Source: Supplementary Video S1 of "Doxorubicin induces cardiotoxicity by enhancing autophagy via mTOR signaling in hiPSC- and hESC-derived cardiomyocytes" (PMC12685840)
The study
The authors differentiate human induced pluripotent stem cells (hiPSCs) and human embryonic stem cells (H9 line) into cardiomyocytes in culture and use them to study the heart toxicity of the cancer drug doxorubicin.

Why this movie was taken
It is part of the basic characterization of the differentiated cells, at about day 10 of differentiation (CHIR99021, then IWP2, in RPMI/B27 medium), before the metabolic purification step and before the stage at which drug is tested. It appears to be a single transmitted-light view of a dense cell layer, with no fluorescent marker. No drug treatment is mentioned for it. Frame interval, playback speed and scale are not given; there is no printed clock or scale bar.

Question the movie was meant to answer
What activity, if any, do the differentiated cells show on their own, and how is it distributed over the field and over time?

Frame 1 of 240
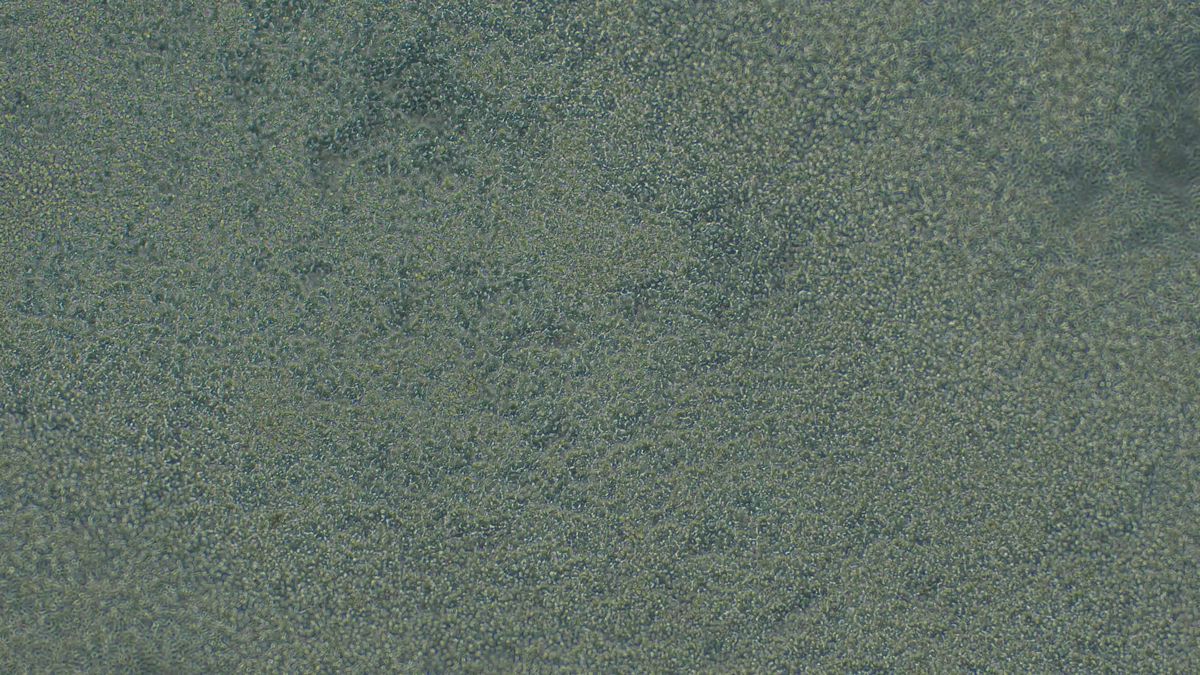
This is a crowded sheet of human stem cell derivatives, probably from hiPSCs, about ten days after being steered toward heart muscle. CHIR99021 inhibits GSK3, switching on Wnt signalling to make mesoderm; IWP2 then blocks Wnt secretion, which lets that mesoderm become cardiac. Because metabolic purification has not yet been done, the sheet probably mixes immature cardiomyocytes with non-muscle cells, and nothing here labels which is which.

In other work, cardiomyocytes of this age often fire without a stimulus: pacemaker current and calcium cycling from internal stores depolarise the membrane, calcium enters through L-type channels, and calcium binding to troponin lets myosin pull on actin. Gap junctions pass the depolarisation on, so coupled cells can beat together while passive neighbours are dragged along. The movie asks whether these cells do this, how regularly, and over how much of the sheet.

For now the cells form a nearly continuous layer, packed so tightly that individual outlines are hard to follow. Its density is uneven, and some regions lie out of focus, which suggests that the layer varies in height or is multilayered. A single frame cannot show whether the tissue is contracted, relaxed or quiescent, so this serves as the reference for later displacement.

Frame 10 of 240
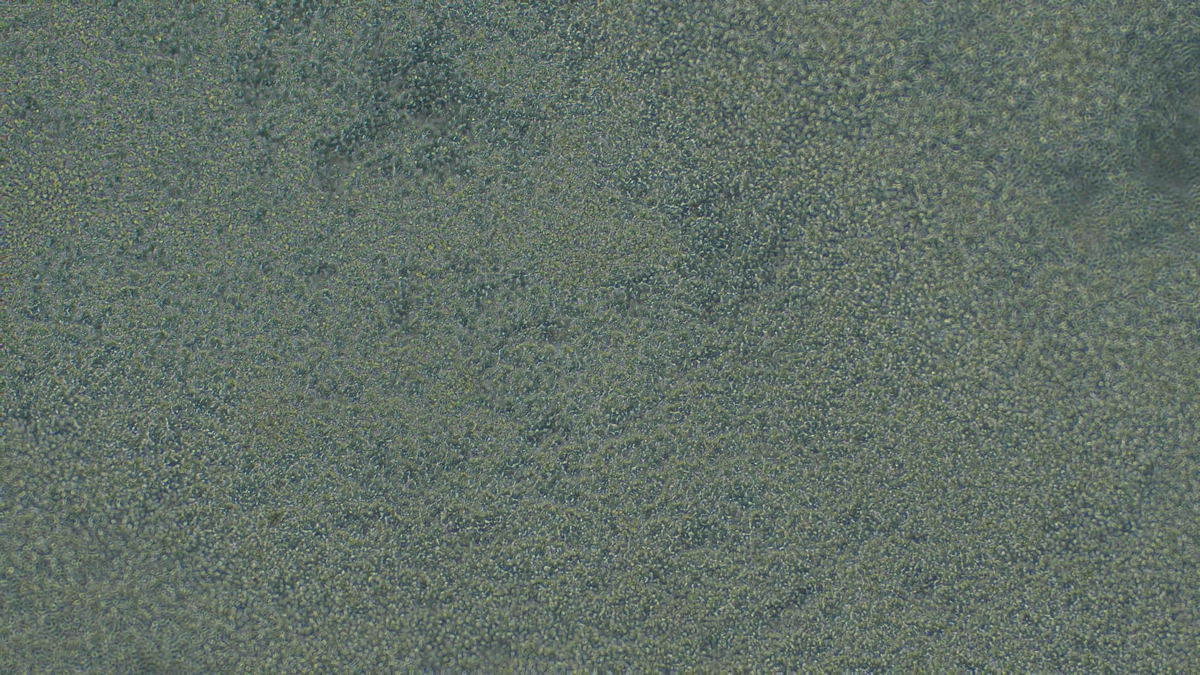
A contraction is already under way as the movie opens and spreads from the upper left toward the centre, the first evidence that contractile cells are active here. The far-left tissue moves inward from the start. Cells around the upper-left sparse patch are first drawn a little farther outward, reverse at about frame 5 and then move inward, while the central patch is pulled back toward them, fastest between frames 5 and 8. The tissue between the patches is squeezed, and tissue just right of the central patch is stretched. The lower middle follows the centre, the lower right has only begun to move and the upper right is still, which argues against a stage or camera shift.

This order probably reflects excitation passing from cell to cell, with rising calcium driving actomyosin shortening a little later in each region. Displacement does not identify the muscle cells, since passive neighbours tethered by junctions and matrix would be dragged too. A return to rest has not yet appeared; it would separate a beat from slow tissue retraction.

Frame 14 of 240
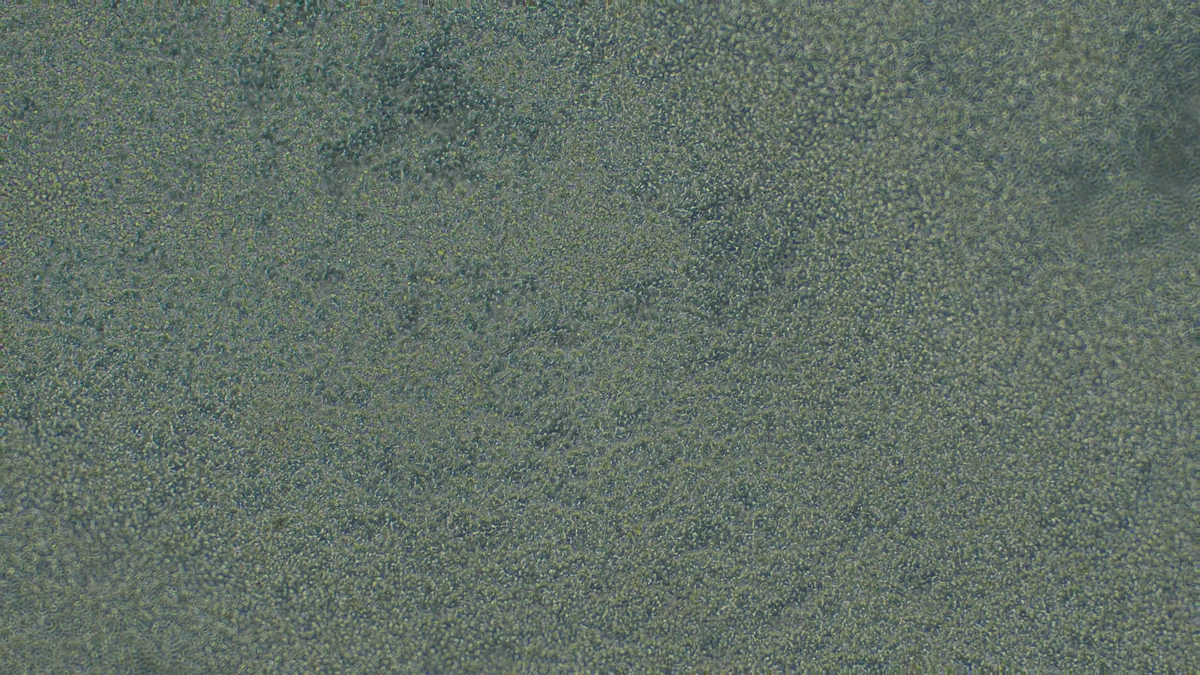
The contraction moves on through the sheet. Cells around the upper-left patch keep moving inward and downward, and the central patch, which had just been pulled toward them, now reverses and moves the same way by even more. Farther on, the tissue right of the central patch is still drawn toward the upper left until about frame 11 and then turns, and the lower right is drawn that way until about frame 13. At the far left, the inward motion has stopped and the cells begin to slip back. The upper right stays almost fixed, which again rules out a stage shift.

The same pull-then-reverse movement therefore appears later and later toward the lower right. A travelling contraction explains this well: each region is first stretched toward the muscle already shortening behind it, then carried the other way as its own cells and those ahead of it shorten. The far-left tissue is already lengthening, so calcium there has probably begun to fall while cells farther on are still contracting. Motion alone does not show the electrical wave, and a full return to rest remains to be seen.

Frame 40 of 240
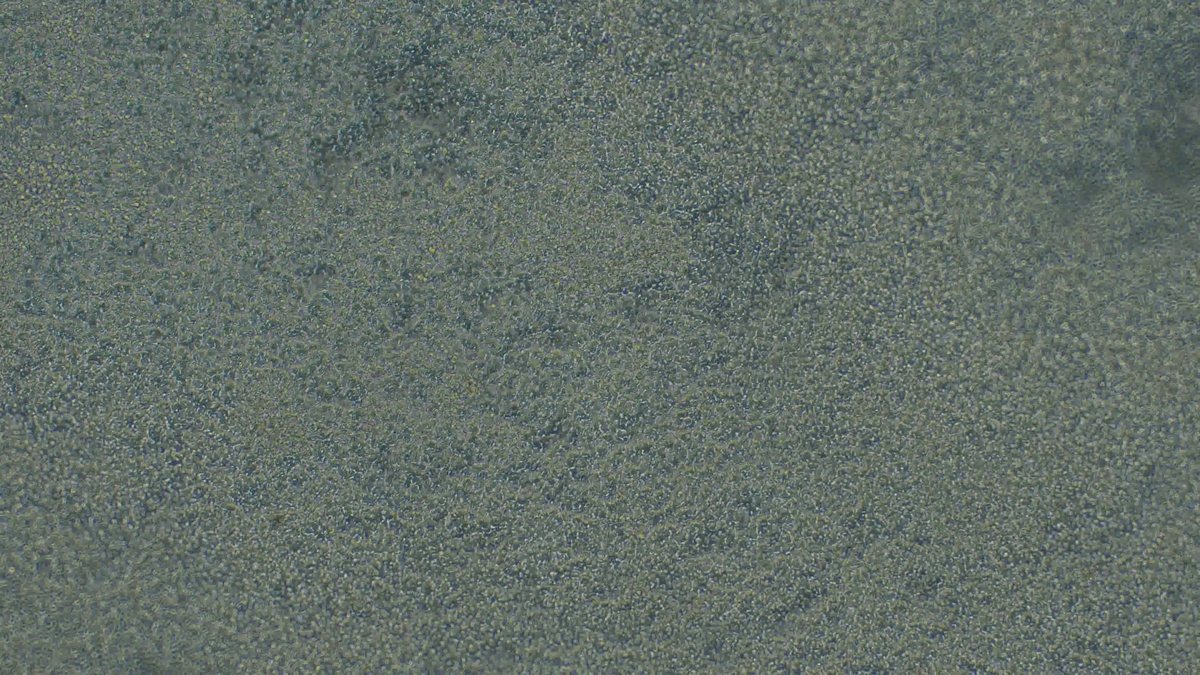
The sheet finishes its first beat, rests, and then starts a second. The left-hand tissue recoils outward first. The central patch continues toward the lower right until about frame 19 and the lower right until about frame 23, so relaxation arrives in the same order as contraction did. Each region slows as it settles, and from about frame 29 to 34 the whole sheet is nearly still.

This shows a reversible contraction, not one-way retraction. In cardiomyocytes generally, SERCA returns calcium to the stores and Na⁺/Ca²⁺ exchange removes it from the cell; cross-bridges then detach, and stretched neighbours and matrix pull the tissue back. The long, slowing return fits that.

From about frame 35 the far-left cells are drawn quickly outward, followed a few frames later by those around the upper-left patch, while the central patch has hardly begun to move. Because this follows a rest, it is not more recoil. Muscle farther left, perhaps outside the view, is probably shortening and stretching its neighbours. With no frame interval, no rate can be given.

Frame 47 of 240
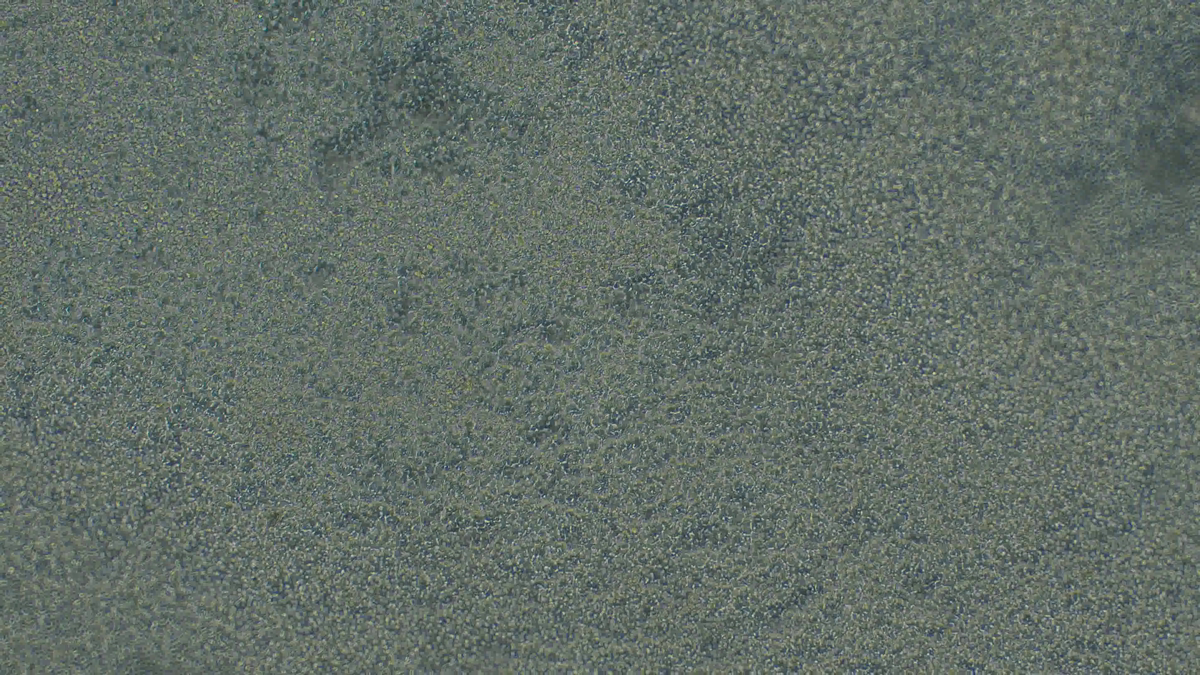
The second contraction crosses the sheet in the same order as the first, so the activity recurs. Cells around the upper-left patch are drawn farther outward until about frame 43 and then reverse, while the central patch is pulled toward them with growing speed and reaches its farthest point about five frames later. The tissue between, stretched at first, is now compressed, and the tissue right of the central patch is stretched. The lower right has just begun to follow and the upper right barely moves.

The moving border between shortened and stretched tissue is what conducted excitation would produce: cells behind it have raised calcium and are pulling, while cells ahead are still relaxed. The central patch travels about as far as the upper-left patch does, although drag from one contracting site should fade with distance, so muscle along the way is probably adding its own pull. Spontaneous beating is now the best reading, although two contractions cannot establish regularity.

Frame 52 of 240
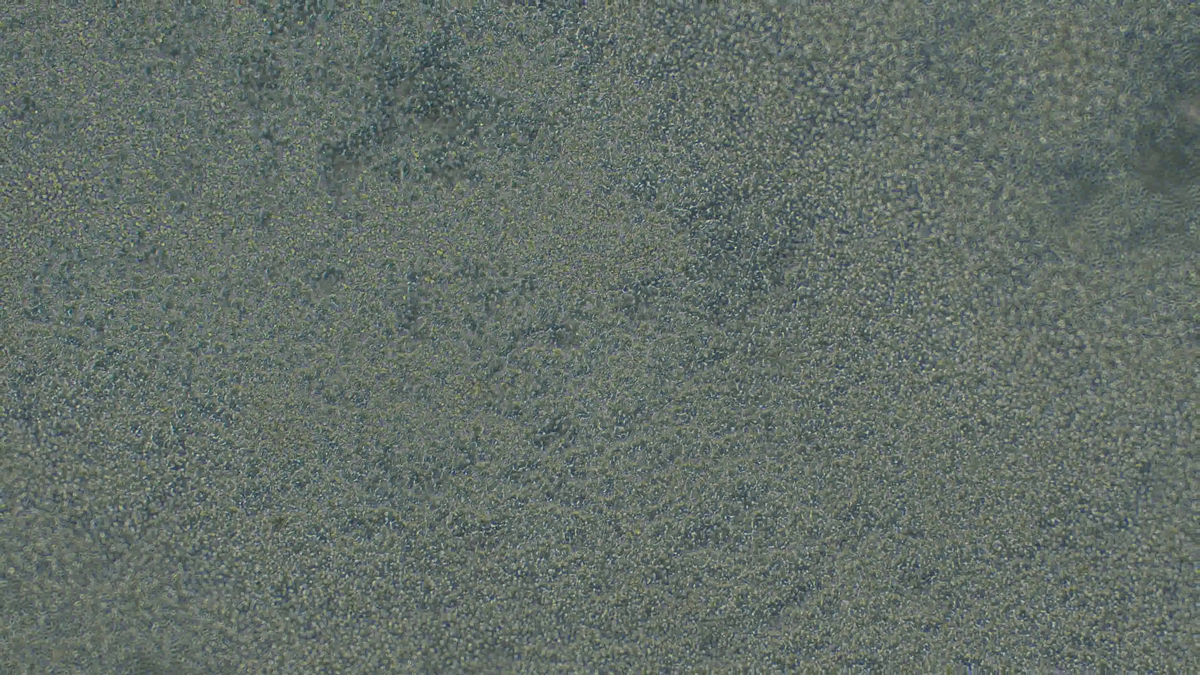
The second contraction passes the centre and reaches the lower right. Cells around the upper-left patch sweep inward and downward, and the central patch, at its farthest point near the start of the interval, reverses and moves the same way by a similar amount. The lower right is meanwhile drawn toward the upper left almost throughout. Only the upper right stays nearly fixed.

The tissue between the two patches is at its shortest now, while the far-left tissue has already lengthened again. One part of the sheet is therefore relaxing while the next contracts and another is still being stretched, so the cells are not all activated together. The repeated two-phase movement follows from this: a region is pulled back toward the muscle that fires before it, then forward as the contraction goes past. Calcium is probably falling in the far-left cells while it is still high near the centre, although a calcium or voltage signal would be needed to confirm it.

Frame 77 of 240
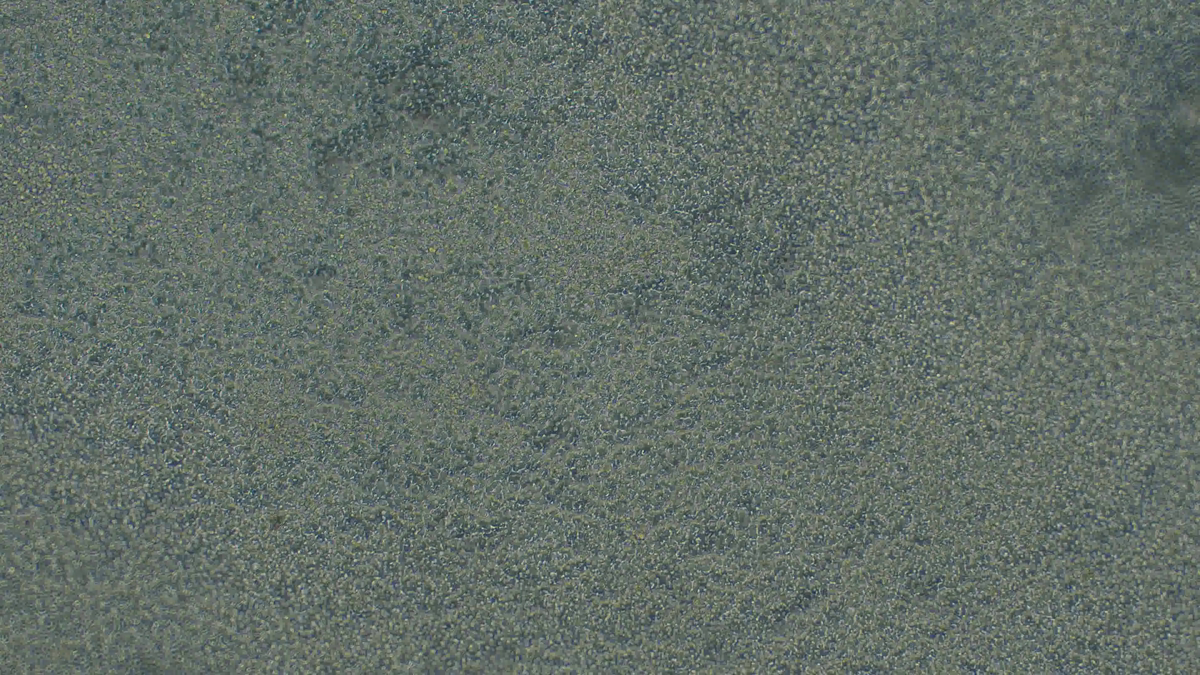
The second beat relaxes across the sheet in order, the tissue rests, and a third beat starts at the far left. Cells around the upper-left patch recoil outward first. The central patch still moves toward the lower right until about frame 58 before it too slides back, and the lower right does so later still. By about frames 67 to 72 every region is close to the position it held in the previous rest.

That full return shows that the shortening leaves little lasting deformation, as expected when calcium is cleared and cross-bridges detach before the next activation. During the pause, pacemaker currents and calcium leaking from stores may bring some cells back to threshold.

From about frame 73 the far-left cells are drawn quickly outward, then those around the upper-left patch, while the centre scarcely moves. This onset comes about 38 frames after the previous one, suggesting regular pacing. The contraction should reach the centre within a few frames.

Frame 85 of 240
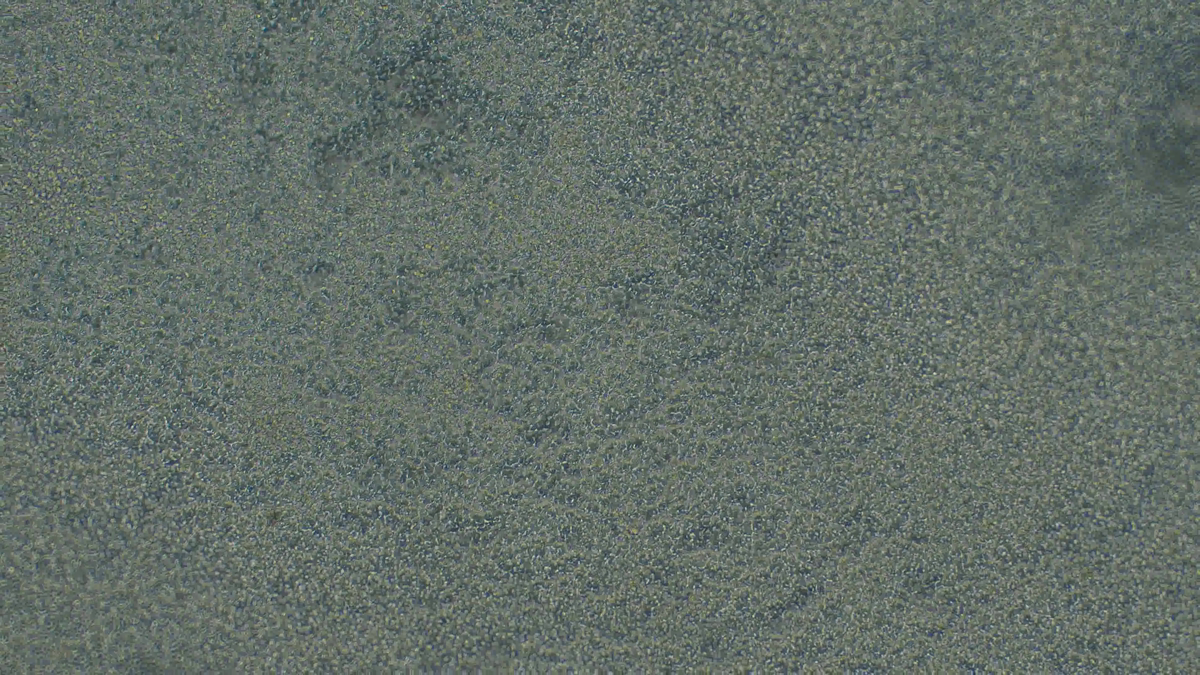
The third contraction travels from the upper left to the centre as predicted, so spontaneous rhythmic beating is now well supported. Cells around the upper-left patch are drawn outward until about frames 80 to 82 and then come back just as far, while the central patch is pulled toward them, slowly at first and then quickly, reaching its limit near the end. Between the patches, the tissue goes from stretched to shortened; the tissue right of the central patch is stretched. The lower right has started to follow and the upper right stays fixed.

The centre lags the upper-left patch by about five frames, as in both earlier beats. A fixed delay in a fixed direction suggests that the rhythm enters this field from the upper left and is handed from cell to cell, probably through gap junctions. The pacemaker itself could lie outside the view. Some of the delay may be elastic loading, but that alone should weaken with distance, and the movement does not.

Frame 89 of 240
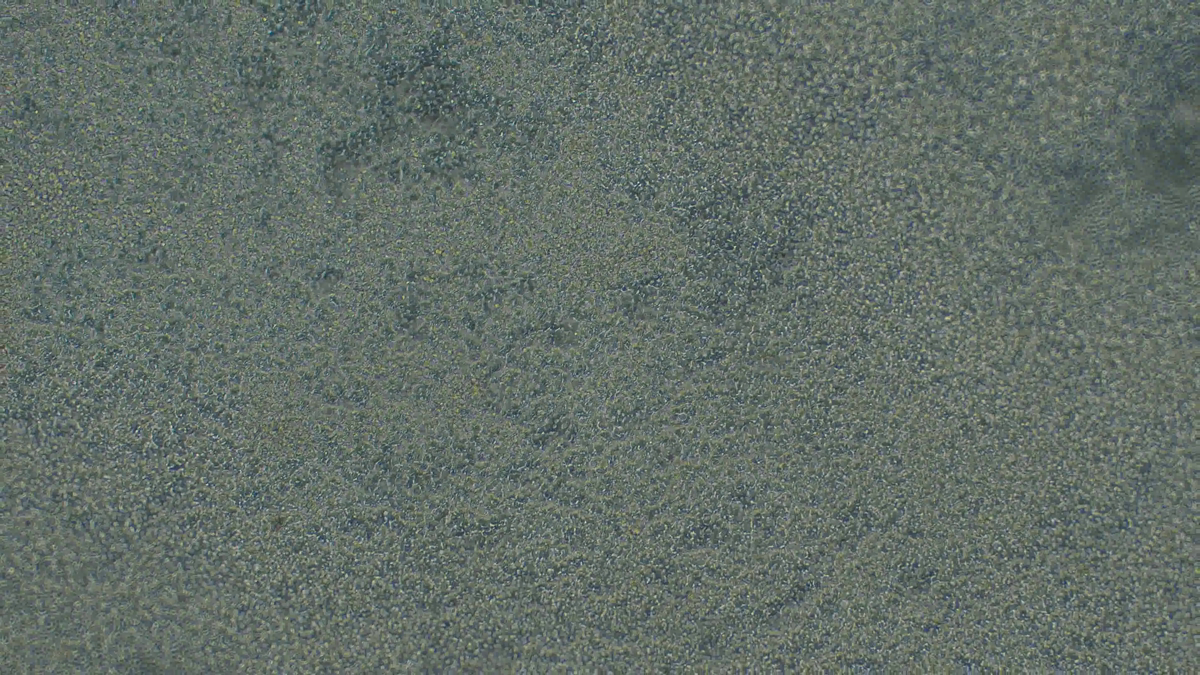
The third contraction moves from the centre toward the lower right. Cells around the upper-left patch are carried inward and downward, the central patch reverses and follows by somewhat less, and the lower right is drawn strongly toward the upper left. Low on the left, cells move as much downward as inward. The upper right hardly shifts.

The tissue between the patches is strongly shortened, whereas the far-left tissue has already gone from shortened to slightly lengthened. Relaxation has therefore begun at the left while the lower right is still being pulled, just as in the second beat.

The two sparse patches change area in a different way from the dense tissue around them: they are stretched as the contraction approaches but shorten little as it passes, while the dense tissue between them shortens clearly. They probably hold fewer, less aligned or weaker cardiomyocytes and are mostly pulled about by their neighbours, although staining would be needed to show this.

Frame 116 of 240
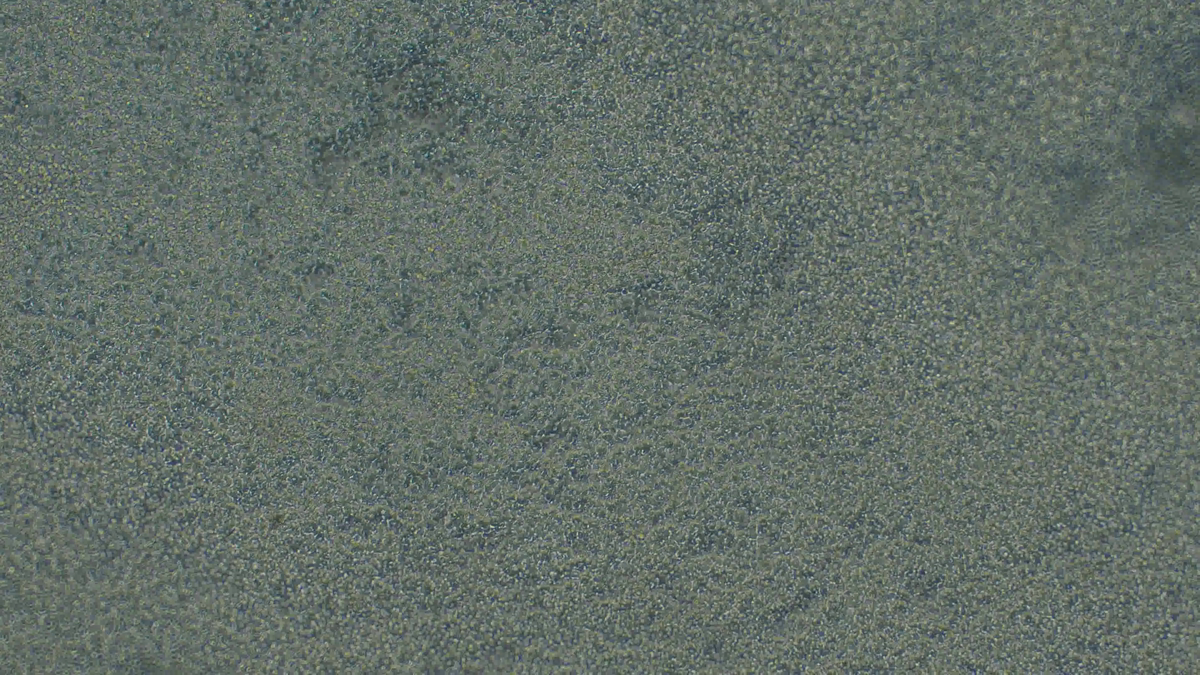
The sheet completes its third beat, rests, and begins a fourth. The far left and the upper-left patch recoil first, while the central patch continues toward the lower right for several more frames and then returns; the lower right follows last. For roughly frames 105 to 111 most of the sheet is nearly still.

The rest probably corresponds to diastole, with calcium low and few cross-bridges attached. Its return after each beat shows that the cells relax fully before the next activation.

From about frame 112 the far-left tissue is drawn outward and slightly upward, followed by the upper-left patch, while the centre has barely started. The far-left cells reach their outward limit at about frame 116, when those around the upper-left patch are still moving outward. The onset again comes about 38 frames after the previous one and starts in the same place, strengthening the case for one steady pacemaker beyond or near the upper-left edge. A circulating wave outside the view could give the same arrival.

